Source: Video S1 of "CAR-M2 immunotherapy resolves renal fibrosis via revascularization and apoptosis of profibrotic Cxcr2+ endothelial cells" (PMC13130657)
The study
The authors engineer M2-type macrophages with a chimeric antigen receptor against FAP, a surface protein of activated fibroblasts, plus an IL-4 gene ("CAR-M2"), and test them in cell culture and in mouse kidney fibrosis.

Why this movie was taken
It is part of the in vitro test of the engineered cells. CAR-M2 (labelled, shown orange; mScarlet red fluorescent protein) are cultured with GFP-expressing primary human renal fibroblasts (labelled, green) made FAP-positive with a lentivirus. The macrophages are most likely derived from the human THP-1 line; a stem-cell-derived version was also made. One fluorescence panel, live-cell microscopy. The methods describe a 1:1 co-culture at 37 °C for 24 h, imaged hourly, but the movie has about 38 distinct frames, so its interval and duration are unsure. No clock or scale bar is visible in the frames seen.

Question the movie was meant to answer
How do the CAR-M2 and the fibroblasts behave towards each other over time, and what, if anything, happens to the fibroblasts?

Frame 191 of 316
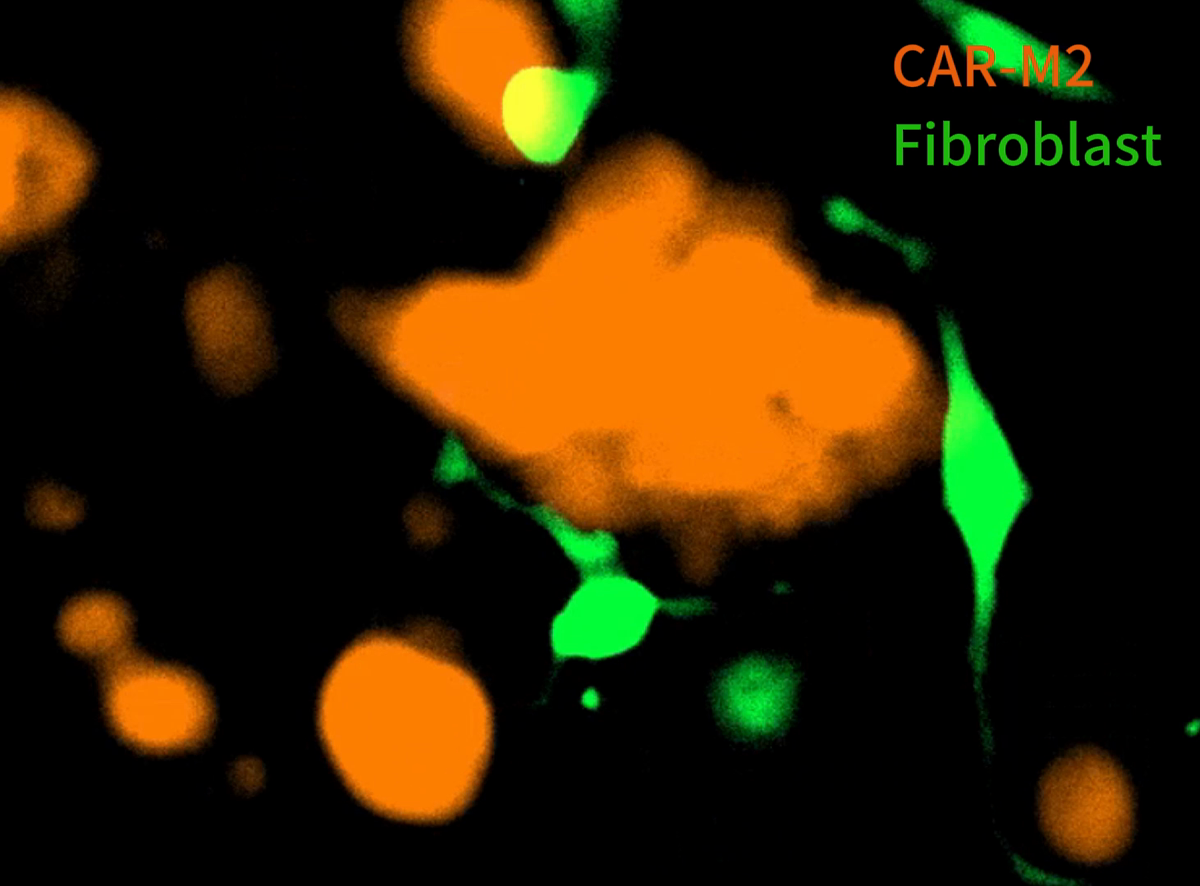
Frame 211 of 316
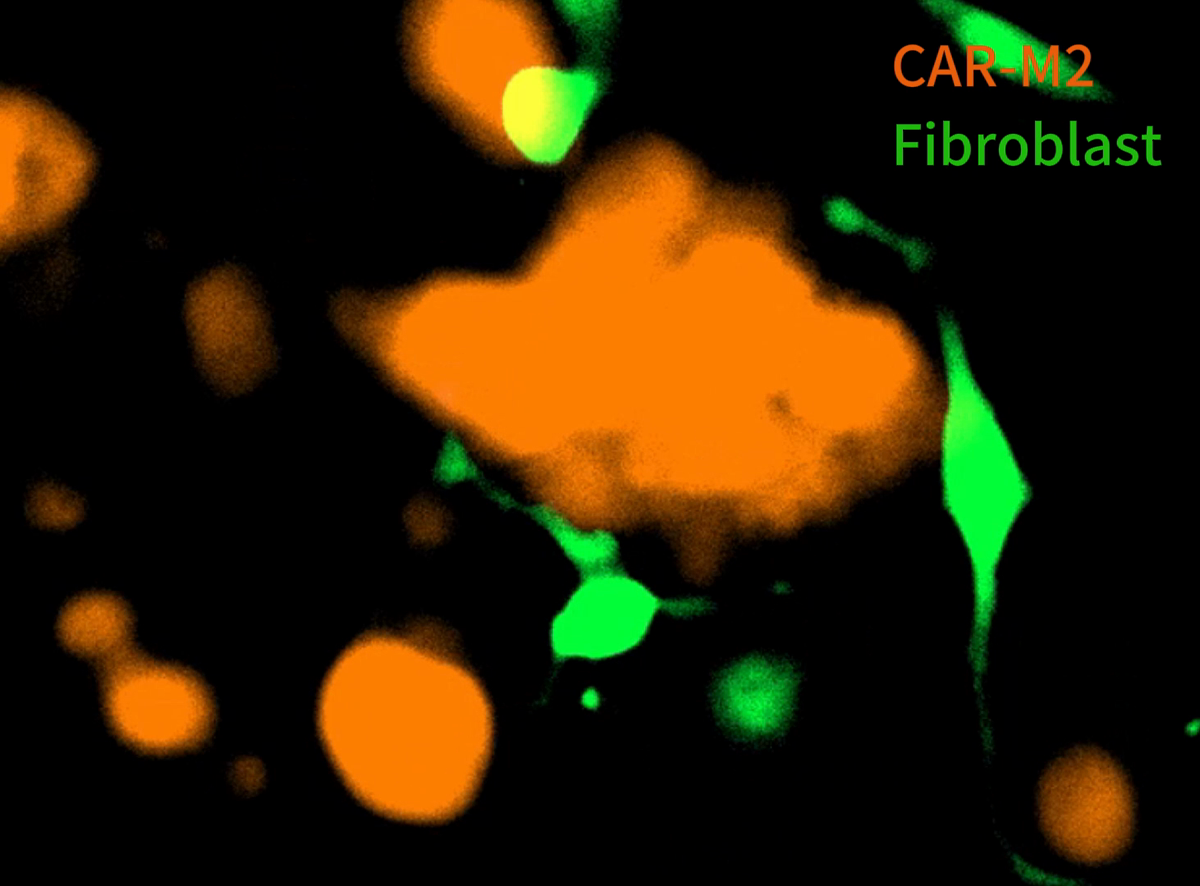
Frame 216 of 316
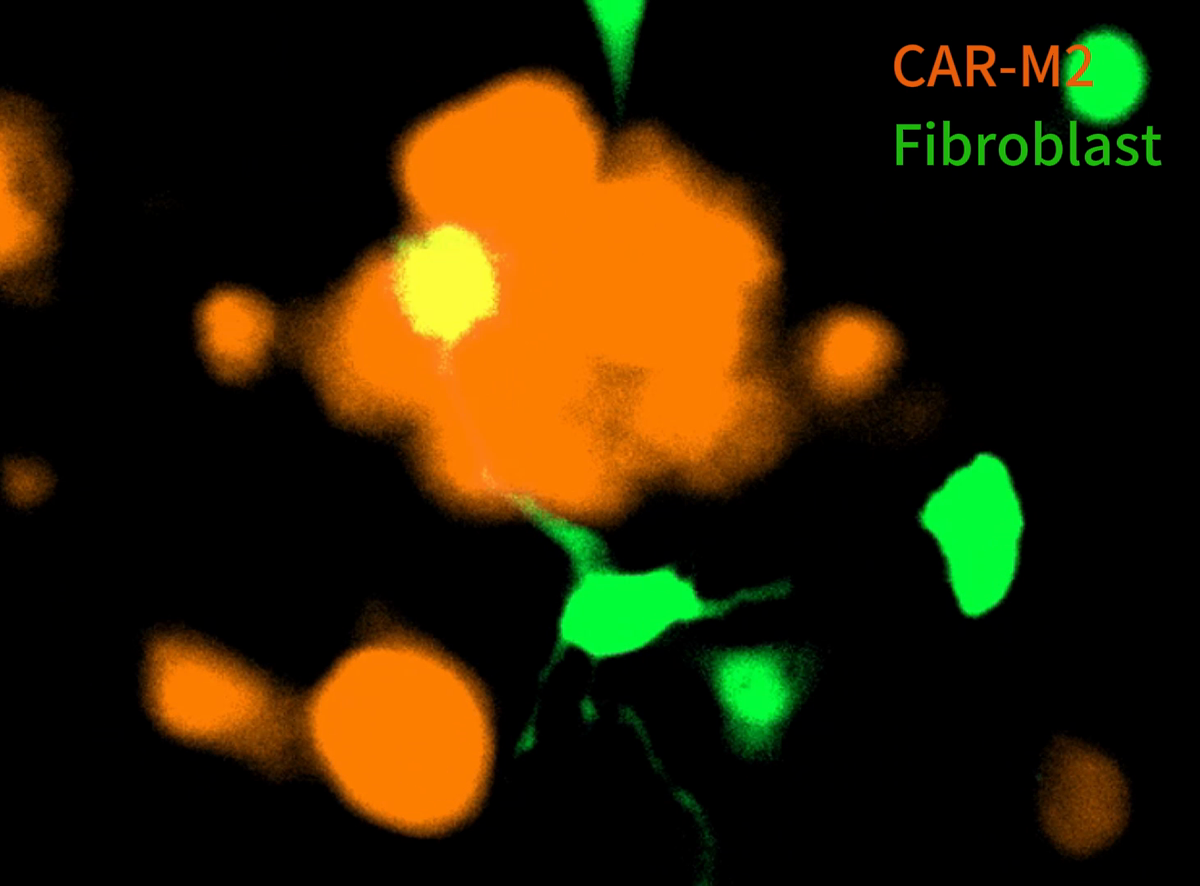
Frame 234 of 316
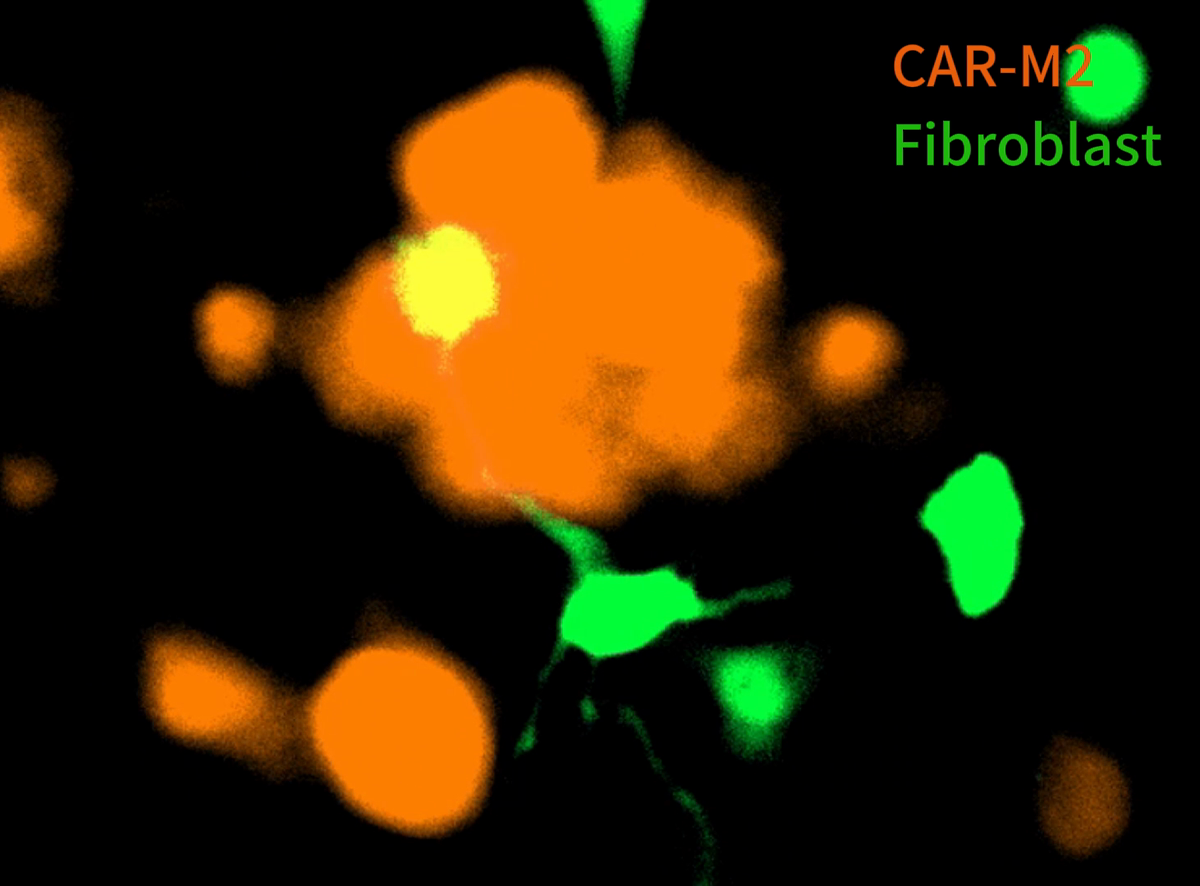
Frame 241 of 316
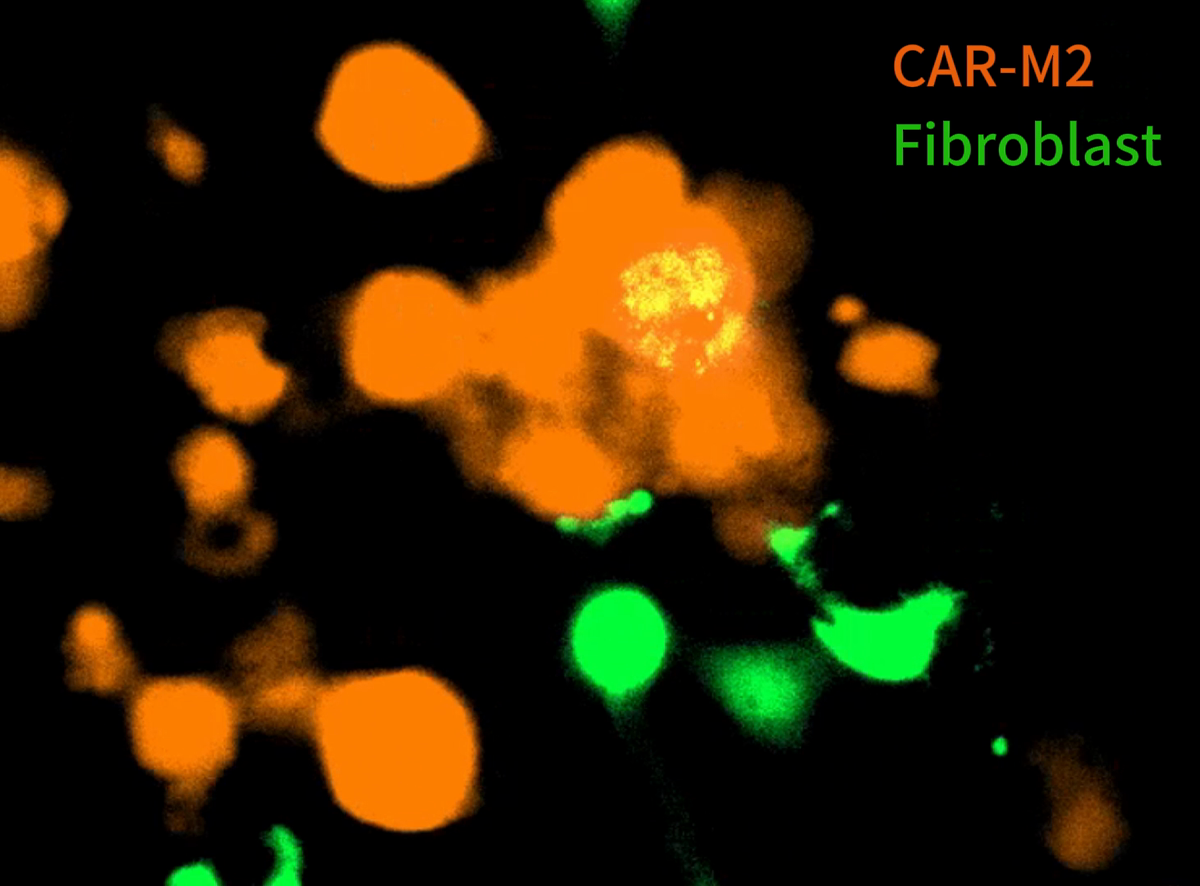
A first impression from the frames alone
A fibroblast process runs through or under the macrophage mass and ends in a cell-sized GFP body. Seen: at 191 a beaded process reaches the cluster edge and a faint tinted spot continues its line inside the macrophage outline. At 216 an unbroken faint strand runs from the compact fibroblast across the cluster to a smooth, bright, rounded body, and at 241 the strand is gone. Known: cargo in a sealed phagosome should not stay joined to a cell outside. Inference: this could be (a) a process being drawn in while cytoplasm collects in a bulb, i.e. partial uptake of a still attached cell; (b) two fibroblasts joined by a thin bridge beneath the macrophages; or (c) a rounded fibroblast simply lying over or under the cluster. Option (a) would be an unusual route, with a living target drained or severed through its process rather than engulfed whole. The background does not predict the strand.

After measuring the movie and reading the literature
Thin strand from outside fibroblast to body in macrophages
In one image of one movie, a fine green strand runs across a macrophage clump from an outside fibroblast to a round, cell-sized fibroblast-coloured body; the outside cell does not shrink, so two fibroblasts linked or overlapping by a thin process are more likely than one cell being drained.

What cannot be known comes first. This is one event in one of ten images, in a single clipped plane, so nothing here shows whether the strand or the body lies inside, under or over a macrophage. The test that would decide it, GFP exchange or optical sections, cannot be run on this file.

The first reader noticed a tie between a fibroblast outside a macrophage clump and a rounded body within its outline. In projection that tie is real. The overlay hides weak GFP beneath saturated orange, but the blue part of the fibroblast colour keeps it. There an unbroken line joins the two; its weakest point is 10.2, against at most 2.78 for 320 random paths through macrophage areas. In the next image the line is no longer detected, a green remnant sits at the cluster edge, and the outside cell is round. Of two images with a body in the cluster, one has the strand.

Draining of the outside cell is not supported. Its soma measures 7,912 px before and 8,900 px when a body of 9,949 px is present. It lost much area one image earlier, when it contracted and was left with thin processes; no body is seen then. A second fibroblast, already round and overlapping a macrophage, is missing from its place when the body appears. I therefore favour two fibroblasts, at about 65%, with the lower one's process reaching or crossing the other cell.

Three measurements count against certainty. The upper cell was still joined to a spur at the image edge at 191 (8.7), so it may have withdrawn. The body is 41% larger than that cell. And the strand is strongest beside the body, thinning mid-way, so its upper half may be the body's own tail (20%). True partial uptake stays at about 8%.

The second co-culture movie shows no such strand in 12 crops, but at a magnification too low for a fair test. The paper prints these images in Fig. 1I as 0-6 h of engulfment; the strand is not discernible there and not mentioned in the passages retrieved. Fig. S2 holds no co-culture images.

Bridges between dying and healthy targets that affect uptake are known (PMC5485076), as are attached lobes eaten from living cells (PMC9536838). What is left is a single instance. Its use is a caution for this image: GFP overlapping a macrophage clump need not be a sealed, swallowed cell.

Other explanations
1. Trailing tail of the body, stretched as it moved, meeting the lower cell's process. About 20%. For: signal tapers from both ends to a minimum mid-way (1281, 158, 691). Against: at 191 no strand led from the spot to the upper cell (1.0-2.1, within the null). This differs from the leading reading only in who owns the upper half of the strand.

2. Option (a): a process of a living cell is drawn in and its cytoplasm fills a bulb. About 8%. For: continuity; the strand is lost and an edge remnant remains; the origin of the body was not tracked, and the upper cell may have left by the top edge. Against: the body (9,949 px) is larger than the soma said to feed it, and that soma did not shrink. Its fall from 18,978 to 7,912 px came one image earlier and could be read as early draining, but no body is seen at 191 and the shape change fits contraction.

3. Display or codec artefact. About 3%. For: clipped overlay, compressed video, one image. Against: weakest strand point 10.2 against a null maximum of 2.78 in 320 pairs.

4. Others, such as an incomplete division bridge or fusion. About 4%; no test possible here.

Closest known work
Nearest opened: PMC5485076 (passages). Thin nanotubes join dying PC12 cells to healthy ones and raise uptake of the healthy ones by macrophages. Same: a thin bridge between two target cells with macrophages present. Different: PS-labelled tubes, UV-killed PC12 cells, confocal. Left as new here: only the instance, a GFP strand from an outside fibroblast to a body within a CAR macrophage cluster, n=1.
PMC9536838 (opened, passages): still-living worm germ cells lose lobes to cannibalising neighbours; closest to option (a). Different: development, worm. 
PMC13050468 (opened, passages): human stem-cell-derived CAR macrophages trogocytose T-cell targets; antigen loss, no strand in the passages read. 
PMC12716991 (opened by keyword; abstract): low target tension favours trogocytosis. 
PMC7262594 (opened, passages): macrophages pull debris in with their own filopodia; here the strand has the fibroblast's colour. 
PMC13079925, PMC5524646 (abstracts only): lethal nibbling by Rac-enhanced cells; thin tunnels in amoeba trogocytosis. 
PMC13130657 (source, opened): same images, strand not described.

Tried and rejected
Green minus half red as a GFP map misses the strand because the overlay is not additive; blue used instead. Whole-object areas join soma and strand; opened soma areas used. Integrated GFP as a draining test: unusable, clipped. The 25 repeated frames are one image, not replicates. First null (60 pairs per image, maximum 1.87) was restricted to low-blue saturated pixels and was too lenient; the wider null (320 pairs, maximum 2.78) replaces it. The spot-to-lower-cell value 0.71 in a check came from a poorly placed endpoint; bead endpoints give 3.5-6.0. Tracing the upper cell into the cluster: not possible, and its link to the top spur at 191 (8.7) leaves escape open. mmc3 as a replicate: no comparable event, poor power. Literature searches in checks gave no fibroblast tether across a CAR macrophage cluster.

